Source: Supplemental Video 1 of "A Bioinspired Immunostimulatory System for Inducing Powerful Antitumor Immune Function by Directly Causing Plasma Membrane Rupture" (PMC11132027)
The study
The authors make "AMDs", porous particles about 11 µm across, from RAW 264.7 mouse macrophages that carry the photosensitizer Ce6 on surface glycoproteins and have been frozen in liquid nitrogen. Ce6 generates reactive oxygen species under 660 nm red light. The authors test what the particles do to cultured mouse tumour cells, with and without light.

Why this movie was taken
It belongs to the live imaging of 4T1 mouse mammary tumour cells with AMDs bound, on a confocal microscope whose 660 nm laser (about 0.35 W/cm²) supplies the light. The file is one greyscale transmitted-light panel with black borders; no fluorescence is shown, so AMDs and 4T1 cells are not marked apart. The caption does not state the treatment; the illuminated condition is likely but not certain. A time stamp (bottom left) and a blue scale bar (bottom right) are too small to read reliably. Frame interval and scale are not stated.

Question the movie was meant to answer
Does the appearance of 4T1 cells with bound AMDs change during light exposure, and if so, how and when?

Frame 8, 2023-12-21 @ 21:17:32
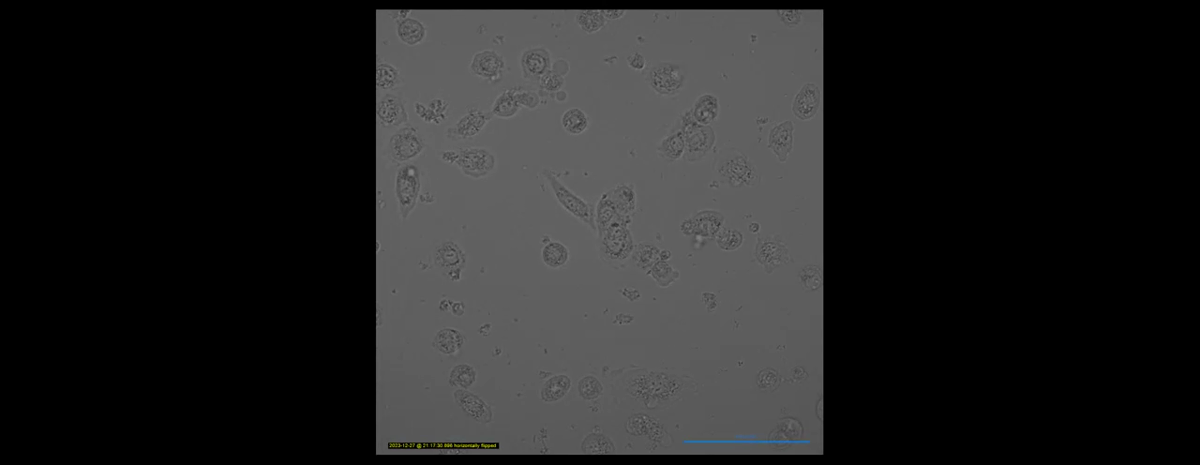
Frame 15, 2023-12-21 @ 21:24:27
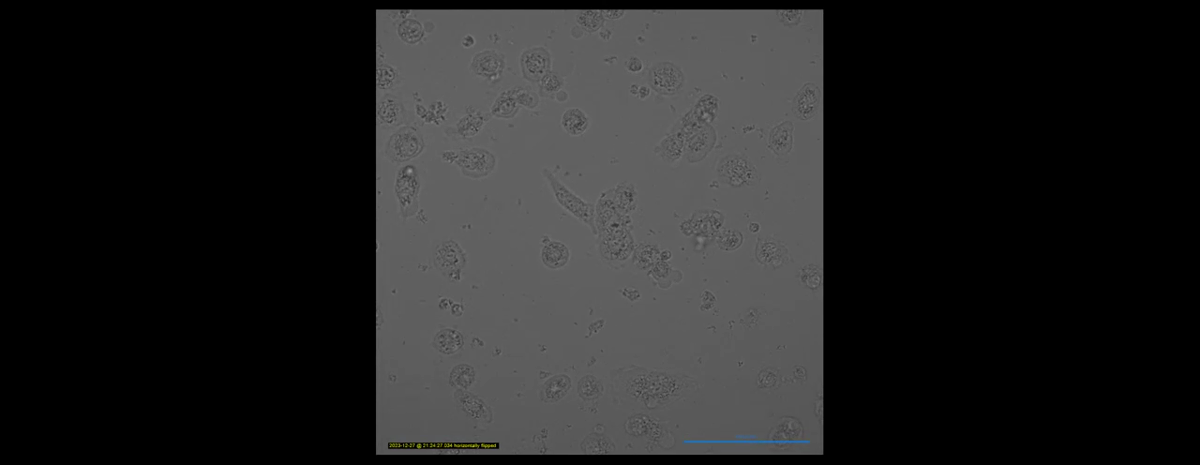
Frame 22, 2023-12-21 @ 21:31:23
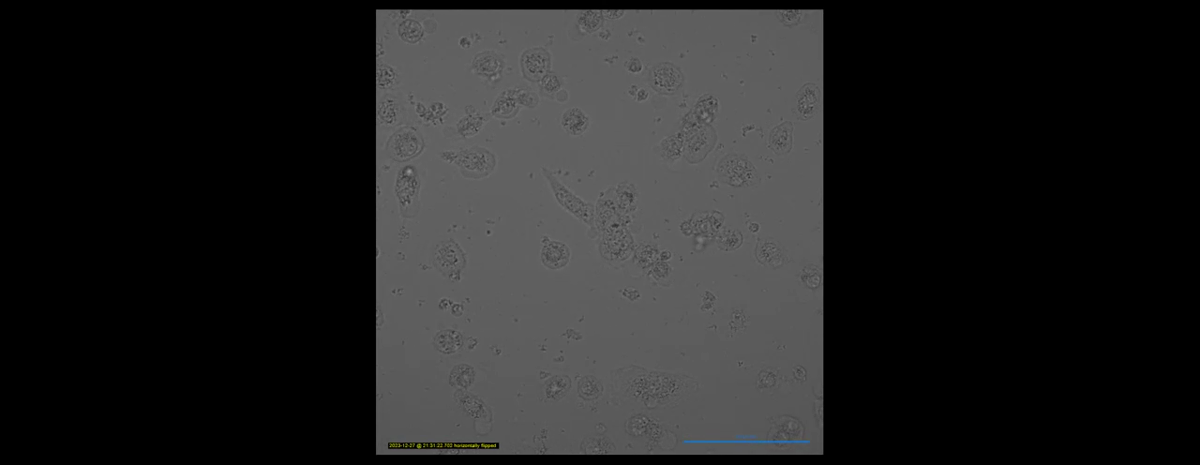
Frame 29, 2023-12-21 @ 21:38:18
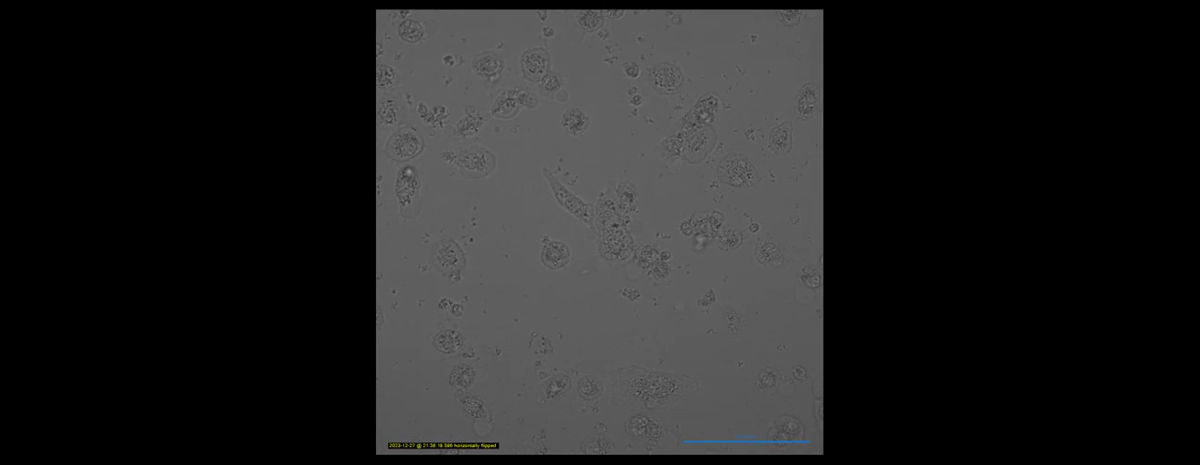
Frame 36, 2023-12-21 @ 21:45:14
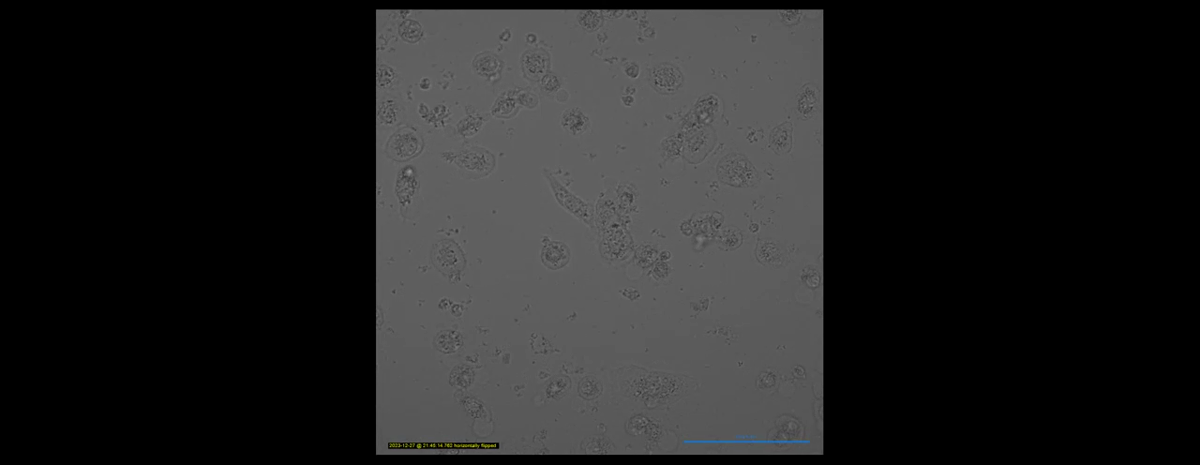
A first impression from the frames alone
Touching cells in one cluster fail minutes to tens of minutes apart, and each membrane lifts off a granular core that stays put. Seen: the middle cell gains a wide clear rim over about frames 5-11, then holds nearly the same outline for about 40 minutes. The lower-left partner keeps a sharp dark edge to about frame 6-8, then turns granular and ragged within a few frames. The upper cell gains a distinct clear rim only from about frame 28-36, and it is still widening and paling after frame 41. The granular centres hardly move. Known: an ion leak with impermeant macromolecules inside drives colloid-osmotic swelling. Inference: the organelle and cytoskeletal gel stays as a fixed core while the membrane delaminates and stops at a volume limit. The stagger between touching cells argues against one uniform dose-to-failure time. It could reflect AMD contact, differences in cortex, or damage passing from cell to cell.

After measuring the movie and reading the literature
Neighbouring dying cells swell at different times
In one cluster of three touching cells, probably dying from light-driven membrane damage, pale rims swell out minutes apart while the grainy interiors change size little, and the time gaps look no different from those between cells that do not touch.

What cannot be tested comes first. There is one movie, with no unlit control, dye, depth series, osmolyte or AMD marker. Cause and mechanism are therefore inference; what follows concerns three cells in one cluster, with 33 traced cells as background.

The stagger is seen. After the codec-blurred opening, the lower-left cell loses its dark edge over frames 6-11, the middle cell's edge advances over frames 6-25, and the upper cell's clear rim separates around frames 16-18 and is nearly complete by 28-36. Median half-rise is 9, 14.5 and 20.5. The upper cell is last, and the latest of 23 timed cells, but the lower-left cell is not shown to follow the middle one. The claims of a 40-minute plateau and of widening after frame 41 do not hold. The lower-left cell also sends out a very faint balloon that was missed.

The granular core is nearly, not strictly, fixed. Granule matching, checked on synthetic 8% strains, gives about -4% (middle), -5% (lower-left) and +6% (upper), far below the rim change. Early granules in two cells cannot be matched at all, so the core is reorganised before it settles. Inner bands draw inward in 5 of 9 cells, and outward in the upper cell. Late stillness is exaggerated by compression. The rim is thus outward swelling plus some inward retraction.

Outward growth is common but not universal: 75 of 257 sectors grew by at least 1.5 px against about 8 that shrank, in 23 of 33 cells; 12 of 33 had almost no median growth, though the trace misses faint balloons.

The stagger does not point to contact. Sectors of the same cell differ by 3.7 frames on average, close pairs by 3.6 (n=7), other pairs by 3.3 (n=246). With seven pairs, spread is unsupported rather than excluded. Unequal AMD load is plausible, since killing rises with AMD ratio (Fig 4C), but AMDs are unmarked here.

The source reports light-dependent swelling and bubbling, and Fig 3A shows touching cells ballooning at different sampled times beside granular bodies, without comment. Variable time to death under one light dose, photo-induced swelling, retained organelles, peroxidation-driven ballooning and contact spread are published. I read this as ordinary asynchronous ballooning death, probability 0.7; only the kinetics of these three cells are new.

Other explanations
1. Damage spreading between touching cells (0.06). Close pairs are not more alike in timing than others: 3.6 against 3.3 frames, n=7 pairs; an earlier cruder test gave 2.6 against 2.2, p=0.75. Spread could also produce a fixed lag instead of similarity, and n=7 is small, so this is not excluded.
2. Focus or codec effect as main cause (0.08). True for frames 1-4. Compression leaves 51-59% of core pixels unchanged per frame in frames 13-28 and 72-79% later, so late stillness is partly an encoding effect; in frames 6-12 only 12-47% are unchanged, so the core is being redrawn then. It cannot explain 3-6 px edge movement at different times in adjacent sectors.
3. Core retraction inside a fixed outline. Contributes: inward inner band in 5 of 9 cells, including about 2 px in the middle cell against 4-5 px of outward growth; in one cell (472,405) the traced outer band did not move while the inner one did. As sole cause in this cluster 0.06.
4. Spread lamella present from the start (0.05): contradicted for the middle and upper cells by measured edge movement; open for the lower-left cell.
5. Some cluster bodies are AMDs rather than 4T1 cells: cannot be tested, not marked (about 0.05 that it changes the reading).

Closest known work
Nearest: PMC13184561 (opened in parts), time-lapse of near-infrared photoimmunotherapy: time to death under one light dose varies with cell line and cell-cycle phase, linked to target level. Same: asynchronous light-driven death, including swelling without rupture. Differs: no touching-cell comparison or core/rim measurement in the passages read.
PMC11132027 (source, opened in parts): same swelling and bubbling; no timing between neighbours.
PMC5732807 (opened in parts): 3D phase imaging of photoimmunotherapy, swelling up to about 30% in 3T3/Her cells, blebs, rupture within minutes. Differs: photoabsorber, time scale.
PMC10611922 (opened in parts): organelles kept in pyroptotic corpses while soluble proteins leave; same idea of a retained core, but gasdermin-driven and biochemical.
PMC6294780 (opened in parts): gradual swelling, up to 50%, before pyroptotic rupture.
PMC10987646 (opened in parts): lipid peroxidation, ion flux, ballooning, then NINJ1 rupture.
PMC11947162 (opened in parts): ferroptosis spreading to contacting neighbours, and photosensitised peroxidation spreading between touching vesicles; has the untreated recipients this movie lacks.
Left as new: only rim and core kinetics for three 4T1 cells in this AMD system.

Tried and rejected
Dynamic-programming tracing locked on inner bands in the upper and lower-left cells; replaced by seeded tracing with overlays and a field-wide sector trace, which has no overlay check, follows the strongest outer band and misses faint balloons. In a check the upper UR trace merges with an inner band before frame 17. Updated-template granule tracking (shifts up to 0.4 px) favours stillness, so it was superseded by direct matching with synthetic +/-8% controls, which shows small real strains. ROI half-change timing missed late rims. Local-SD core area for the middle cell was inconclusive: at SD >5 it went from 478 (frame 6) to 517-597 px later, against the idea of a fixed or shrinking core, while at SD >7 it had no trend. Sectors 402,145 left and 420,195 down ran off the field or were crossed by debris. Searches for bystander and bleb-detachment papers gave nothing closer. My first draft called cells 'isolated' too freely: several have small bodies attached.

